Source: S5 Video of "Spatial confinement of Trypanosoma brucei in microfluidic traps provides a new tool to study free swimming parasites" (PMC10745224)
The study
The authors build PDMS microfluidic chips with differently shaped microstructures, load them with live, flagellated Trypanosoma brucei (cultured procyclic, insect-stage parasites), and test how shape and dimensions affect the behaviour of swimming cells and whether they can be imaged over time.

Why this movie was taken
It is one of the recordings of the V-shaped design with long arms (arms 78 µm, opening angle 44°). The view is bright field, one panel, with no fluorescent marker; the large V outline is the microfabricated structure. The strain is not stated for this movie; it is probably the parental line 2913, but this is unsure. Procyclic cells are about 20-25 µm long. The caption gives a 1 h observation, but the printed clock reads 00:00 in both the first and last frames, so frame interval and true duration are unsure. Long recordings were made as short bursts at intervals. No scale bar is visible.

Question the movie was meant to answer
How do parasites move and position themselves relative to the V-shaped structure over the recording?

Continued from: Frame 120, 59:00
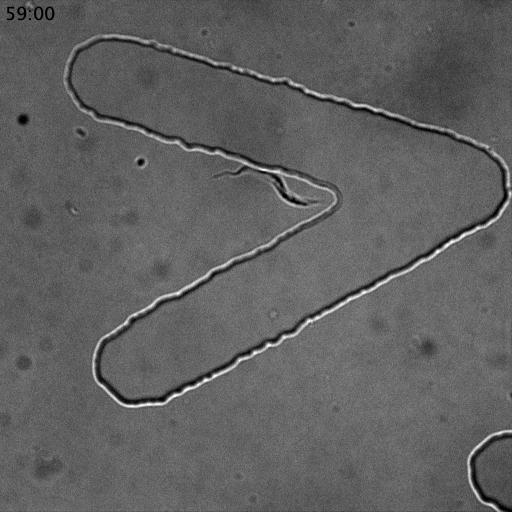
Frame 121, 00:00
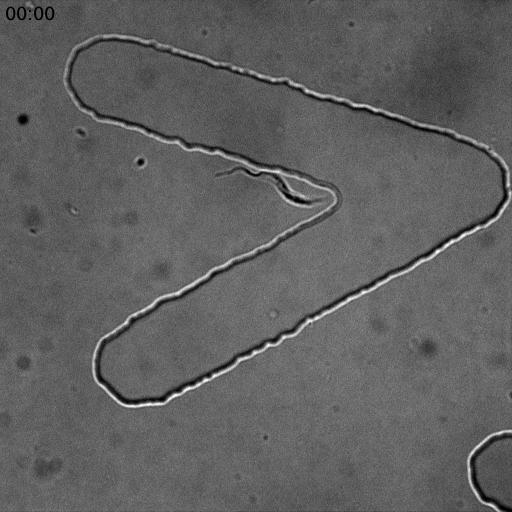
The parasite ends the recording still in the notch, and the outward slide I suspected at 59:00 has not continued. The visible rear and granular body sit about 1 µm closer to the apex, and the front tip reaches slightly less far out, so my idea of loosening posterior contact is weakened. A change this small could be beating or roll about a held or pressed rear. The body stays braced against the arm while the slender, probably anterior, part carries a differently placed pair of bends, just off the wall. The flagellum is therefore probably still active, though wave direction stays unresolved.

Across the movie, this one cell entered the notch, turned, backed into the apex and remained there apart from two brief slips and returns (42:00-44:00 and the first 59:00), despite bending repeatedly. Geometry combined with reversible posterior contact or backward swimming fits best; a single cell cannot separate these. Continued bending argues against retention simply by loss of motility. The printed minutes advance by one per frame and wrap twice, giving nearly two hours of residence; if the stated 1 h is right, the frames are about 30 s apart and every interval here halves.

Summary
A procyclic *T. brucei* is pulled by flagellar waves known to run from tip to base; reversed waves can push it backward (PMC9536576, PMC3499580). Its microtubule corset keeps it slender but flexible. Here one parasite, assuming it is the same cell throughout, starts near one arm inside the V (00:00). It advances almost to the apex by 03:00, with its slender, probably anterior, end then toward the apex, although that end probably faced the opening until 01:00. It turns to face outward by 10:00 and shifts rear first into the apex between 18:00 and 19:00. From there it mostly pivots about its probably posterior end, with its front free (33:00) or bent by either wall. Its rear slips about 5 µm off the apex at 42:00-44:00 and returns by 45:00, and slips similarly but more briefly at 59:00. On the second pass of the clock it alternates between long holds of the body in one pose (about 04:00-22:00 and 30:00-44:00), with its front still reshaping, and freer bending (24:00-29:00, 46:00-59:00). It ends still in the notch (final 00:00). The flagellum probably stays active, but wave direction is never resolved. The printed minutes advance one per frame and wrap twice, nearly two hours; if the stated 1 h is right, frames are about 30 s apart.

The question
Partly answered. This parasite moves inward along an arm, turns, backs into the apex and stays there, facing the opening. The first 00:00 frame shows it near one arm, 33:00 its rear at the apex with the front free, 43:00 its brief release, and 12:00 and the final 00:00 its renewed retention against opposite arms. A probable second parasite passes the mouth at 38:00-40:00 without entering, so the V does not capture every passing cell. In another recording of the same design (S7), cells also stay for more than five minutes beside outer walls and in the open medium, so staying put is not unique to the apex. One retained cell and sparse sampling cannot show whether geometry, adhesion or backward swimming holds it, or how often this happens.

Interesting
1. The rear stays at the apex while the front waves freely (33:00; second-pass 26:00-29:00), yet slips off and returns twice. This could mean reversible or sliding posterior adhesion to PDMS, or continual backward pushing. The position is clear, the cause uncertain. Compare coated and uncoated walls, and image the contact with a membrane dye.

2. The cell enters the apex rear first (18:00-19:00) and returns to it after release (44:00-45:00). Wall contact may favour base-to-tip waves: among narrowly spaced PDMS pillars about half of persistently swimming bloodstream-form trypanosomes swim backward, there read as a way out of traps (PMC3499580). In a closed notch the same response might instead press an outward-facing cell into the corner. An unseen turn or elastic straightening could mimic this. Confidence is low to moderate. Record at 200 frames per second or more with a labelled flagellum, and compare cells with altered wave reversal.

3. Nearly fixed body poses lasting many minutes alternate with strong bending of the whole cell, although the front keeps reshaping in both. The walls may restrain the body, or flagellar activity may be episodic. The pose change is fairly sure, a change in beating is not. Measure beat frequency in burst recordings, in the notch and in open medium, alongside ATP or viability reporters.

